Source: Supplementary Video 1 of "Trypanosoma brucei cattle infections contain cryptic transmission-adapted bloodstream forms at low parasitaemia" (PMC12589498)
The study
The authors infected two Holstein Friesian calves intravenously with T. b. brucei Antat 1.1 90:13, followed them for 60 days, and characterised blood parasites by single-cell RNA sequencing and microscopy, comparing them with parasites from mice and culture. In rodents, dividing 'slender' forms develop into arrested 'stumpy' forms, with a change in cell shape and a shorter flagellum.

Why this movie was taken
To show the appearance of live parasites from cattle. It is a selection of live clips of parasites isolated from cow 1 or cow 2 in the chronic stage (day 51 onwards, per the supplement; the main text cites it beside day 11 data). Which cow each clip shows is not stated. No marker or stain is mentioned; the greyscale images look like phase contrast. The field may change between clips. Preparation, frame interval and scale are not given for the video, and other objects in the field are not identified.

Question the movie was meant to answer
What do live parasites isolated from cattle blood look like, judged against slender, intermediate and stumpy shapes?

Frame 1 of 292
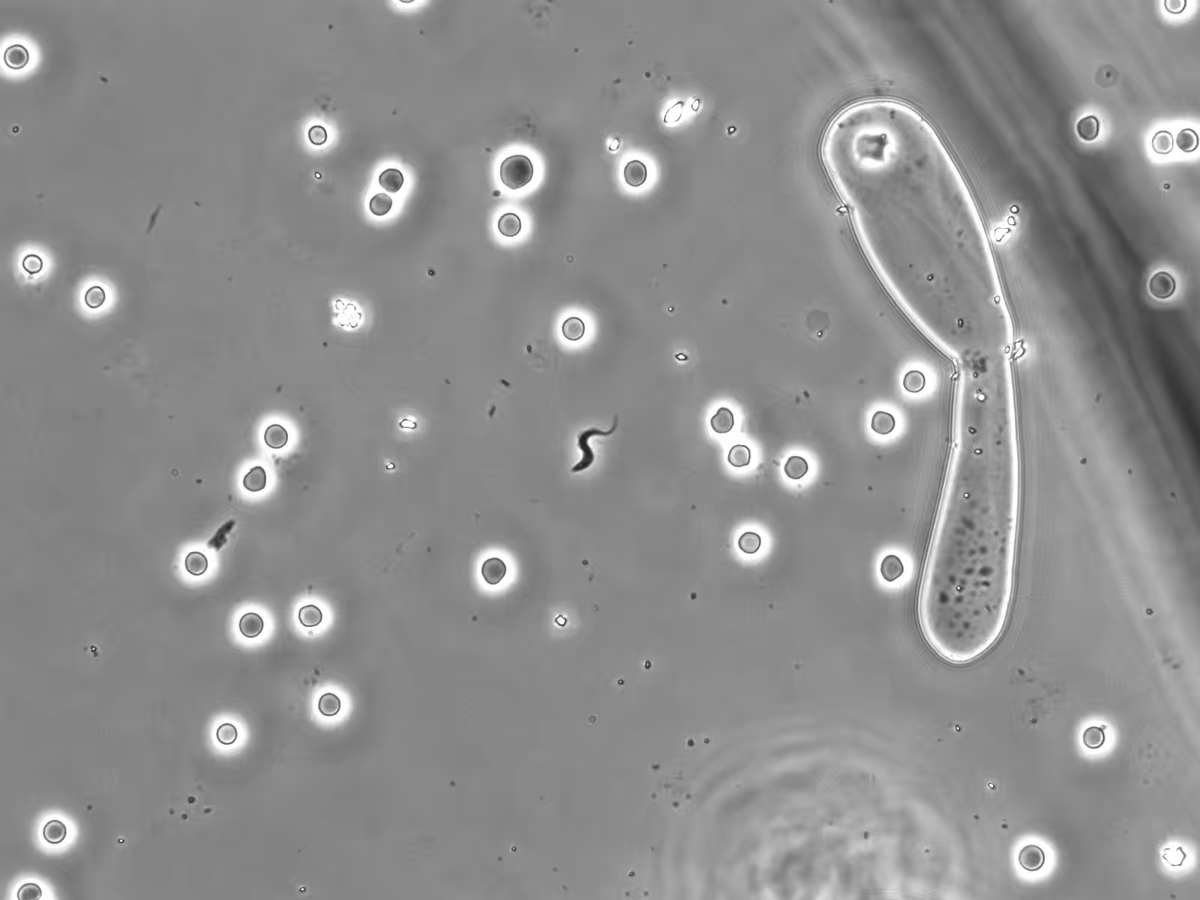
The system is the bloodstream form of Trypanosoma brucei, an extracellular parasite that swims by passing bending waves along a single flagellum. That flagellum emerges near the posterior end, runs attached along the body and usually continues past the anterior tip as a free end. A dense coat of variant surface glycoprotein covers the cell, and coat switching lets the population outlast host antibodies. In rodents, rising density drives proliferating slender cells into arrested stumpy forms, which are primed for uptake by tsetse. The clips ask which of these shapes parasites take after weeks in cattle, a natural host.

Here one parasite lies in open fluid, its phase-dense body thrown into an S-shaped curve, as a bending flagellum would produce, though a single frame cannot show beating. The body tapers into a long, thin extension, probably the anterior free flagellum, and the opposite end, probably posterior, is thicker. This favours a slender or perhaps intermediate shape over a stumpy one, but shape alone cannot establish cell-cycle state, and neither nucleus nor kinetoplast is resolved. No second flagellum or cleavage furrow is evident. The round cells nearby are probably host blood cells, mostly erythrocytes; the parasite appears free of them.

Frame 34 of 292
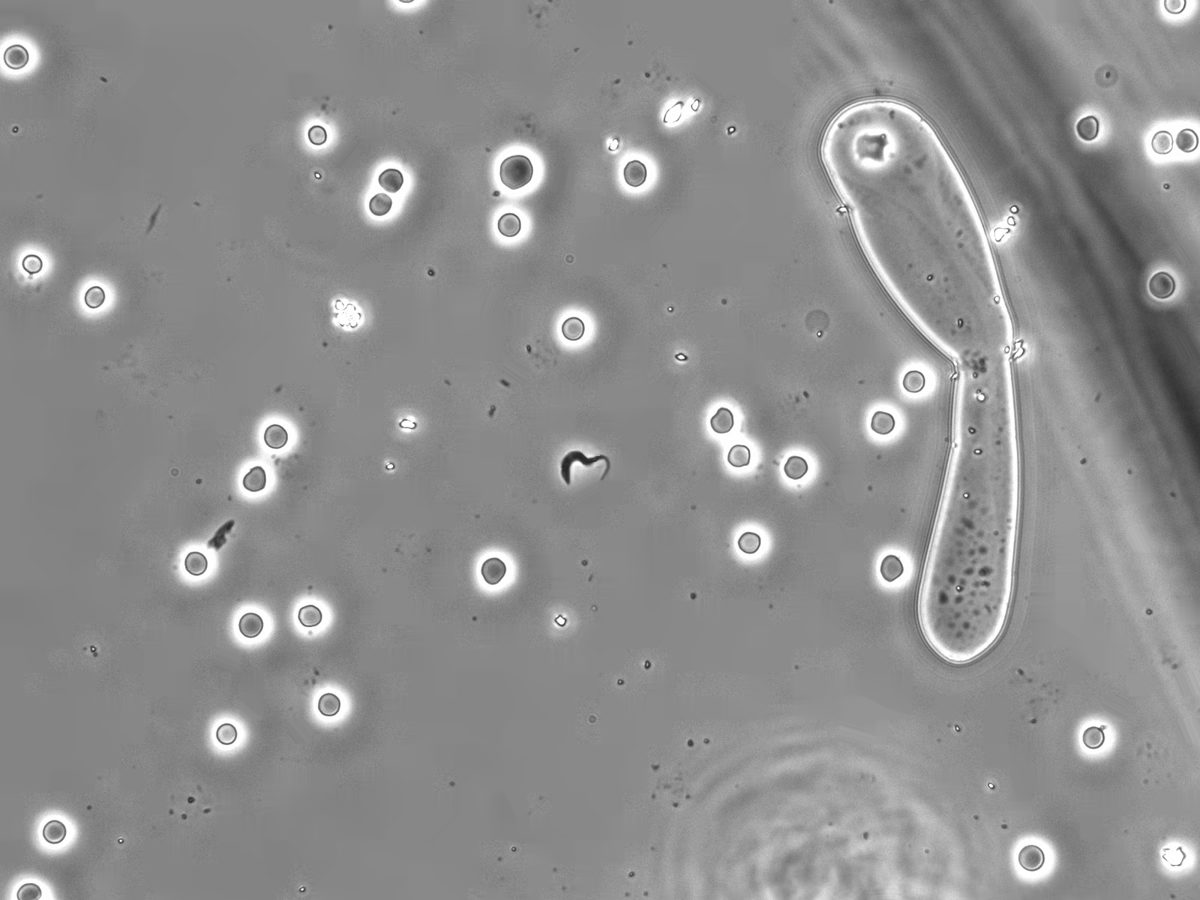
The parasite is alive and beating: its flagellum repeatedly bends the attached body, so the cell goes from an S to a straighter posture, folds its thin end back into a hook, opens again and is now arched. The neighbouring blood cells stay put, so the parasite drives this bending itself, without flow. The force presumably comes from dyneins sliding axonemal microtubules. The wave direction and beat frequency cannot be read at this sampling.

The thin end swings most, supporting its identity as the flexible anterior with its flagellum, while the thicker, probably posterior end shifts only a fraction of a body length. The parasite therefore writhes without making headway. In other studies, bloodstream forms often tumble in thin fluid and swim better among crowded blood cells; weak adhesion to the glass could also explain this.

The taper persists through each posture, so it is not just a viewing-angle effect, again favouring slender or intermediate.

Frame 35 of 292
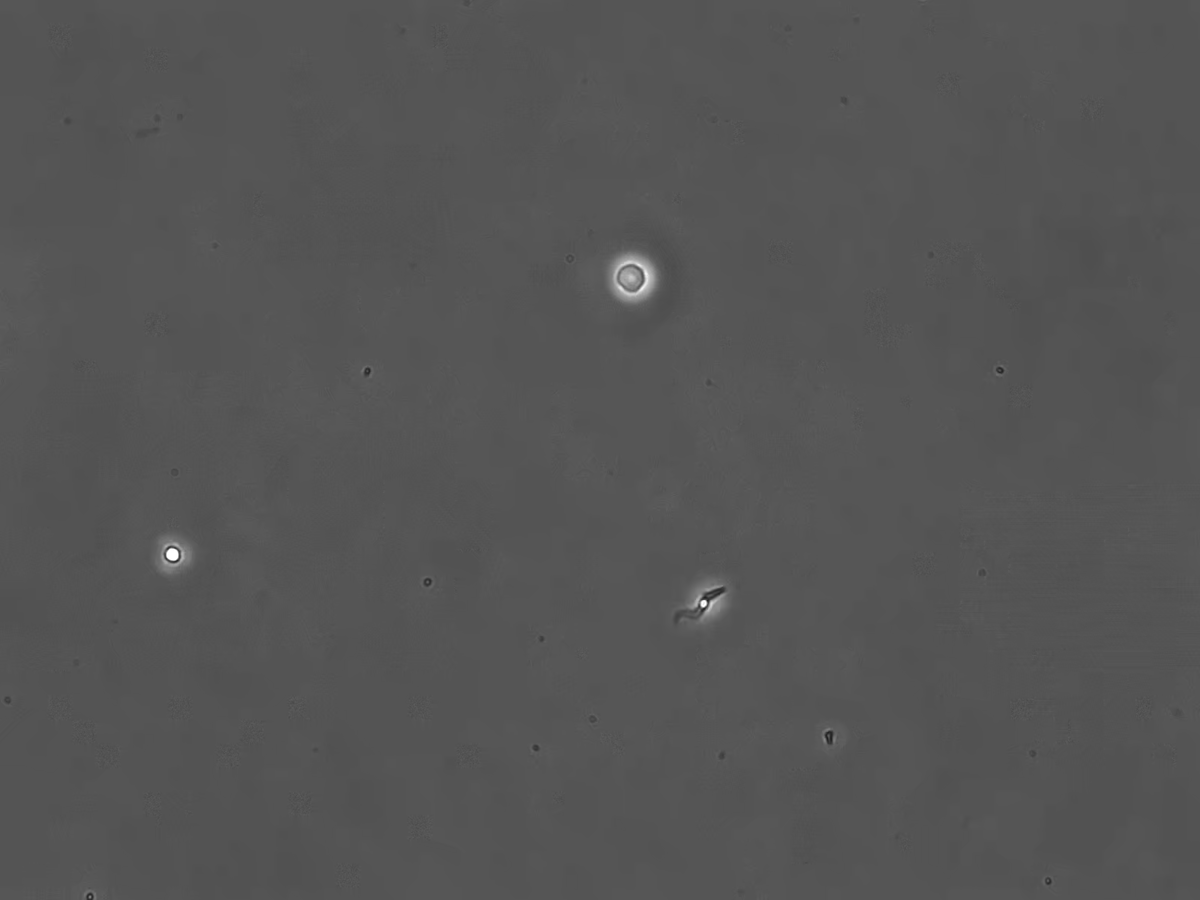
A second parasite is now in view: this is a new clip, so the loss of blood cells and the parasite's new posture are not events in the first cell's life. It may come from the other cow.

This trypanosome has the same basic build. One end is thicker and fairly straight, probably the posterior, and the other narrows into a wavy stretch, probably the anterior carrying the flagellum. Its undulation suggests a bending wave caught mid-beat, though one frame cannot show motion. The elongated, tapering body again fits slender or intermediate better than stumpy, but the free flagellum's length is hard to judge here.

A bright, refractile spot sits at mid-body. It could be a vacuole or lipid-rich inclusion, or a particle stuck to or lying over the cell; a brighter round object elsewhere shows that refractile bodies also occur free. If the spot travels with the parasite as it beats, it is inside or attached.

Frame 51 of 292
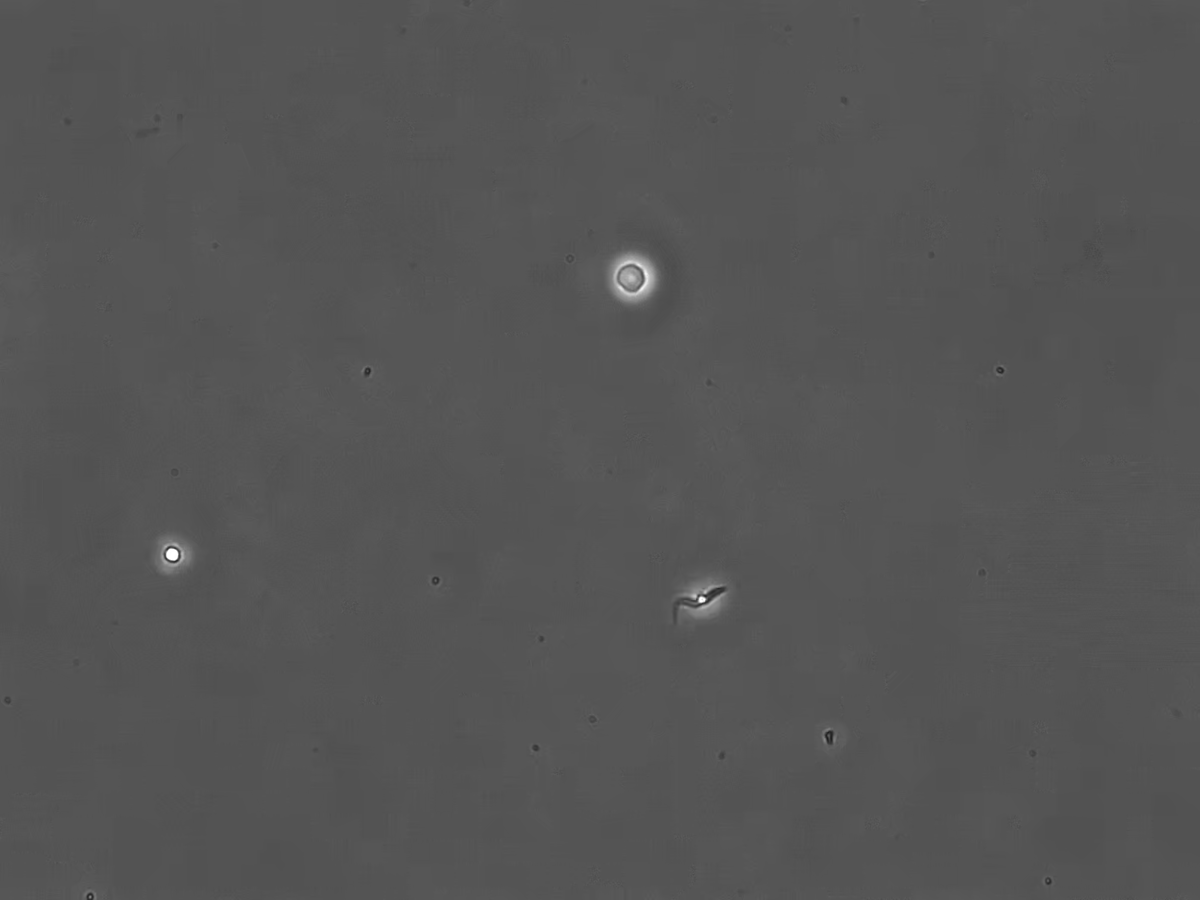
This second parasite is also alive and beating, with its flagellum driving bends mostly through the thin, probably anterior half. That half straightens, drops into a hook, folds into a tight S and a curl, reopens, and ends sharply bent. The thicker end barely shifts, so the cell again gains no ground. It may be lightly stuck to the glass there, or its bending may simply yield no net thrust in thin fluid; the surrounding objects show no directed flow that could move it.

The refractile spot does not persist: it distorts, vanishes as the body folds, then returns as the body reopens. This weakens my earlier idea of a vacuole, lipid inclusion or attached particle. More likely it is a phase-contrast effect where part of the body tilts or twists out of focus, although an inclusion rotating out of view remains possible.

The slim, flexible anterior still favours slender or intermediate, without revealing whether the cell is dividing.

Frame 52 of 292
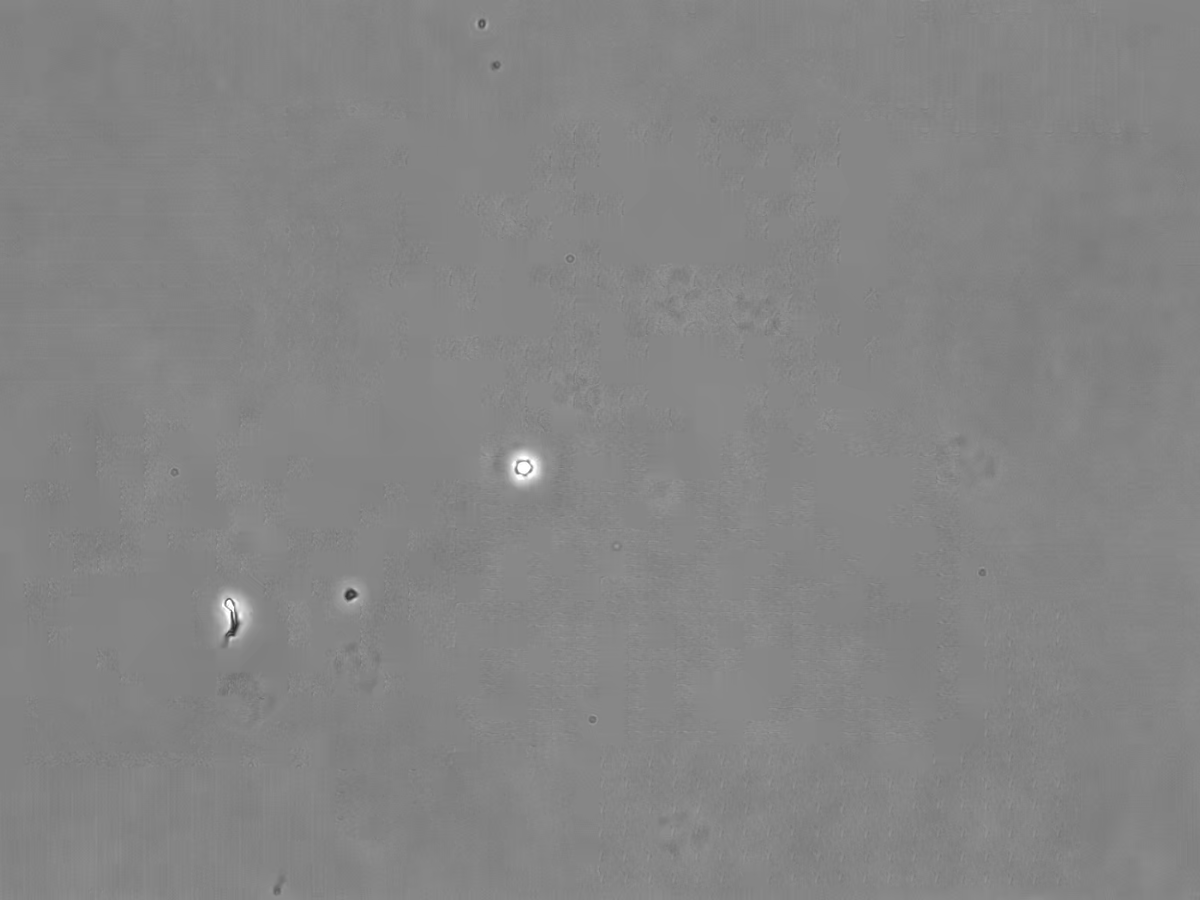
A third parasite now appears in a new clip, possibly from the other cow, so its change of place and posture is not movement by the second cell. This trypanosome seems to be folded on itself: a narrow loop at one end leads into a dark, thicker stretch, and a faint thin tip projects from the other end. The flagellum has probably bent the flexible anterior into a hairpin alongside the body, which would make the faint tip the flagellar end. Alternatively, the tip is the posterior, partly out of focus. A dividing cell with two flagella could also look doubled, so beating must show whether the loop opens.

Folding shortens and thickens the outline, so this compact shape is not evidence for a stumpy form.

The nearby scalloped round body may be a crenated erythrocyte. Several specks keep their positions across both clips, so they probably belong to the optics and cannot support my earlier inference of no flow.

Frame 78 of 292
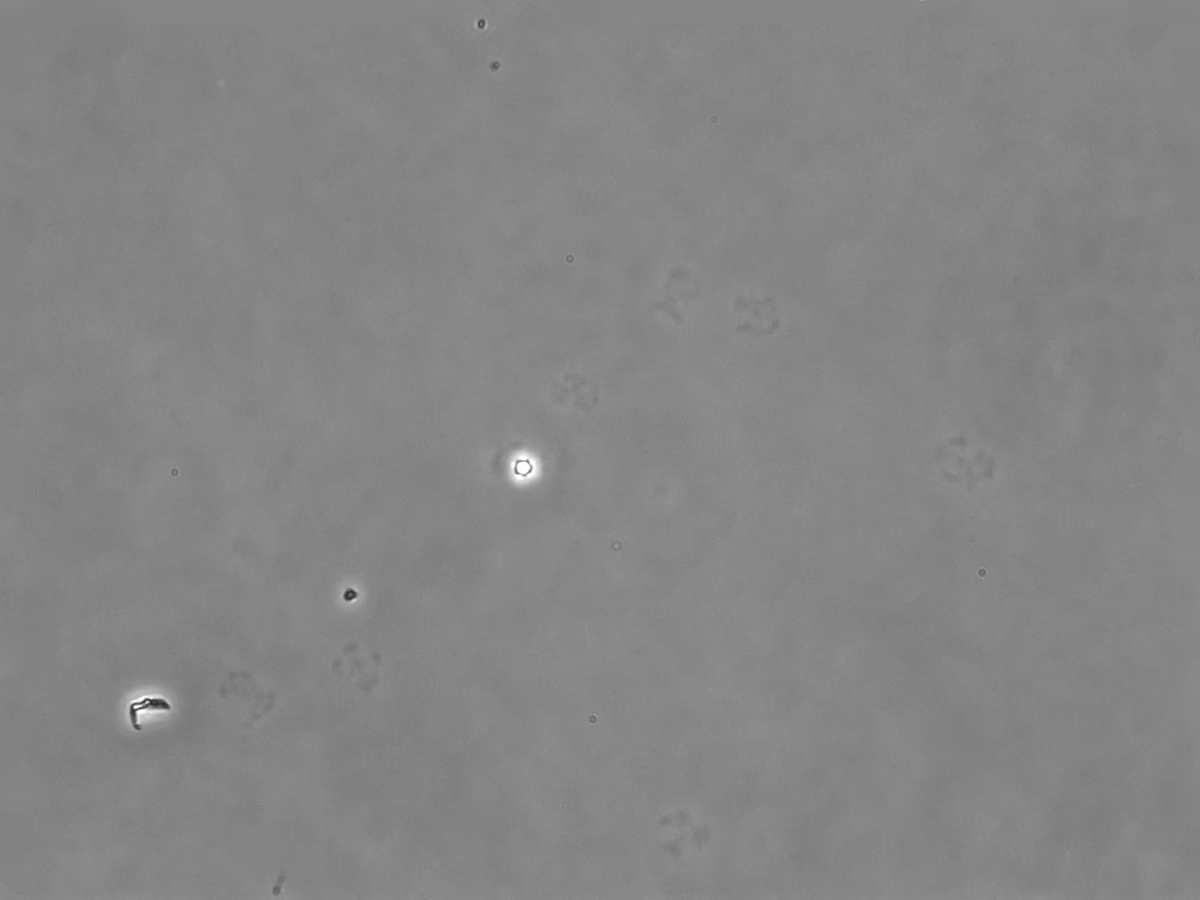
This third parasite is swimming with net progress, unlike the first two: its beating body travels roughly one and a half body lengths along a fairly steady path. The thin, probably anterior end mostly points ahead while the thick end trails, as expected if bending waves run from flagellar tip to base and pull the cell forward; wave direction is not resolved here. The crenated cell and dark body stay put, but both may be stuck to glass, and the parasite's nearly constant pace through very different postures means that drift could contribute.

The cell alternates between a curled hook, a tight S and a sharp bend. As it opens, a single tapering body with one thin tip appears, giving no support for a dividing cell with two flagella. My hairpin-anterior reading now looks wrong: the loop lay at the thick end, where the body was probably tilted or twisted.

The opened body looks fairly stout behind its thin tip, compatible with slender or intermediate; shape alone cannot settle its stage.

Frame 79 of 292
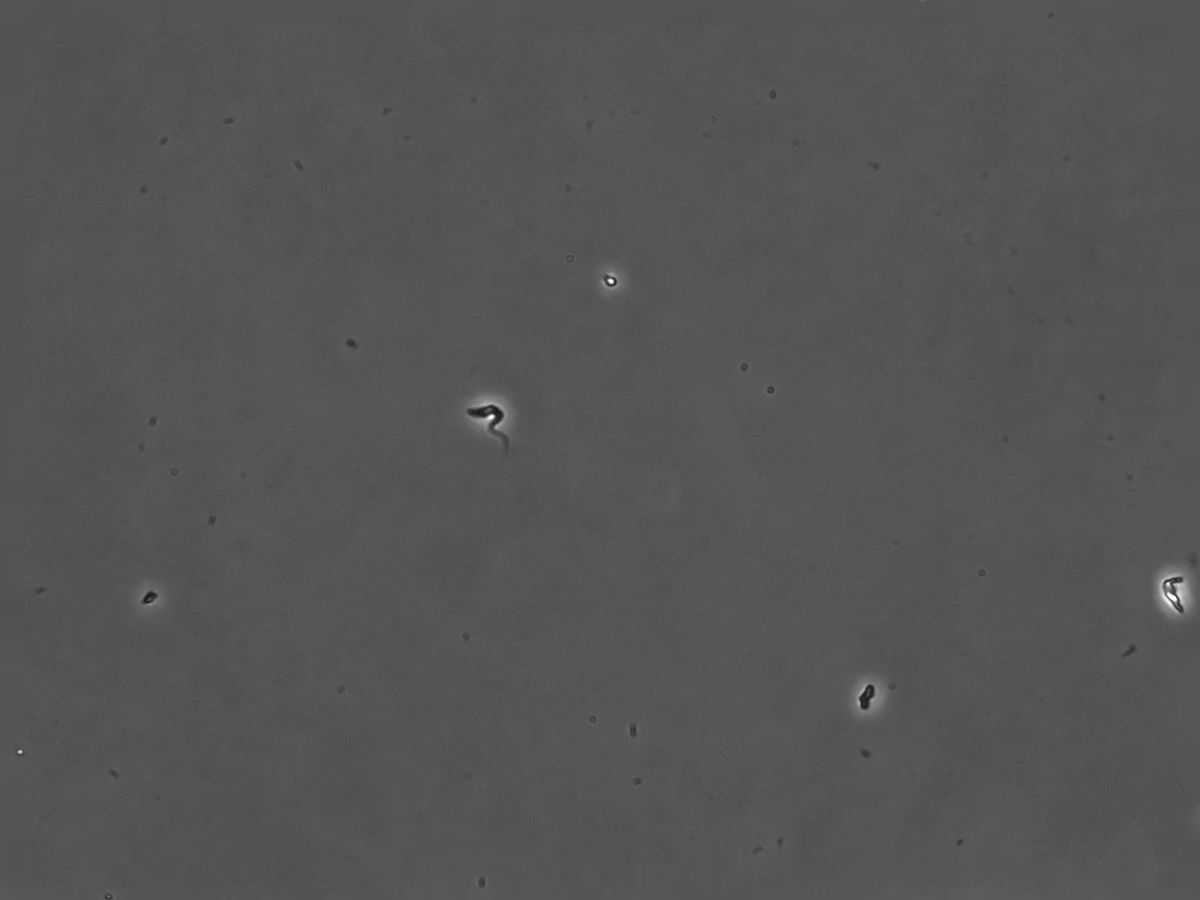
At least one new parasite, and probably two, now come into view in a new clip, so nothing here continues the third cell's swim, and the source cow may differ. The clearer trypanosome is strongly polarised. A dark, stout, probably posterior part turns through a sharp bend into a paler, wavy stretch that ends in a fading tip. That stretch is probably the narrow anterior body continuing into the free flagellum, with its tip tilting out of focus, so the flagellum could be longer than it looks. A long, thin anterior argues against a typical stumpy form. The thick rear leaves intermediate as open as slender, since the bend and tilt may exaggerate its width.

Toward the edge of the field, a folded, tapering body is probably a second trypanosome bent into a hairpin; beating would confirm it. The small dark bodies could be platelets or debris, and their shapes do not identify them.

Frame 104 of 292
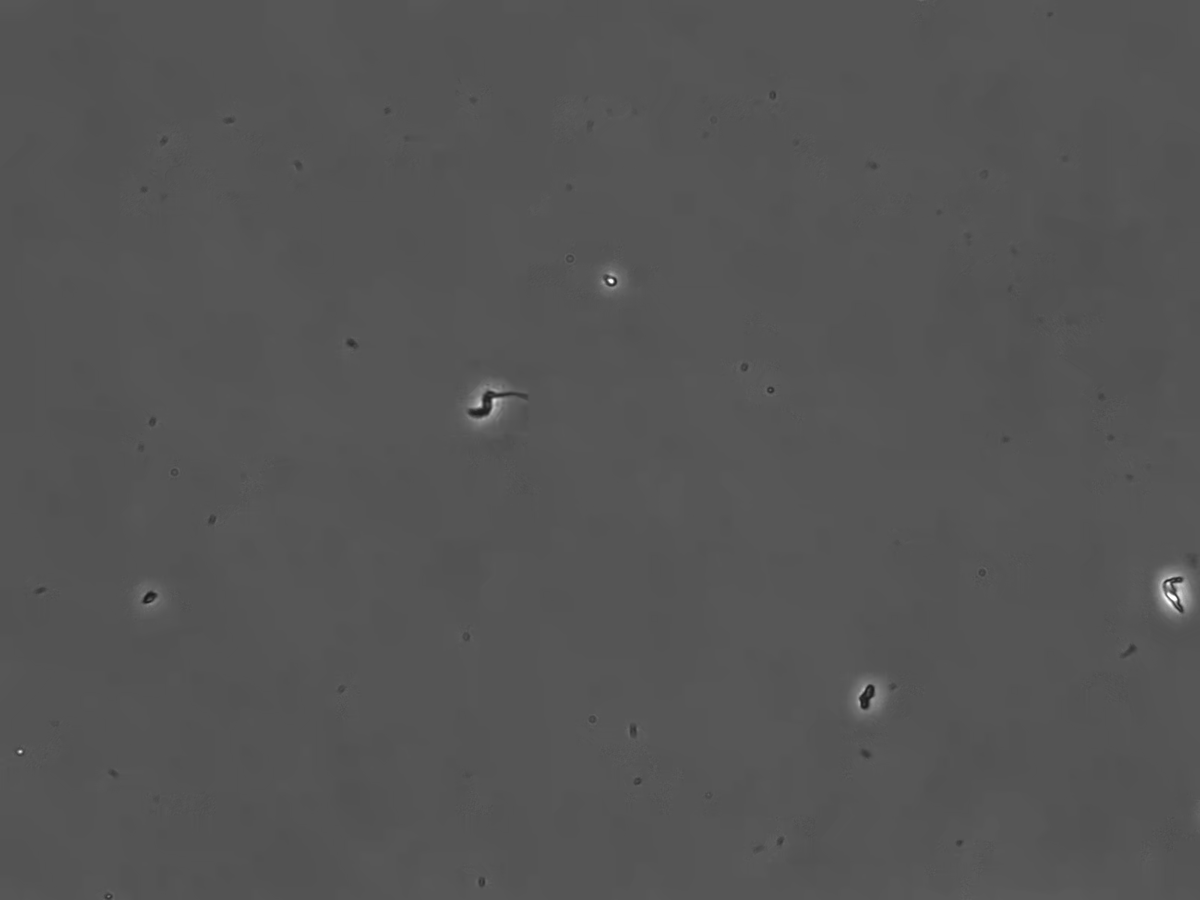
The clearer parasite is alive and beating, but it pivots around its thick, probably posterior end. Its thin anterior folds into a tight loop and then a hairpin, opens almost straight, bends again and finally swings out to the other side, while the rear tip keeps nearly the same place and direction. A free cell should recoil as its front swings, so the rear is probably stuck lightly to the glass, and flagellar work goes into bending rather than travel.

The tip is now sharp along its length, so its earlier fading was probably tilt out of focus. The bright spot appeared only while the body was tightly looped, as in the second parasite, which again suggests optics rather than an inclusion. Opened out, the cell shows a long, narrow anterior, which favours slender or intermediate over stumpy.

The folded body at the edge never changed shape, which weakens my second-trypanosome reading: it may be a dead or immotile parasite, a distorted blood cell or debris.

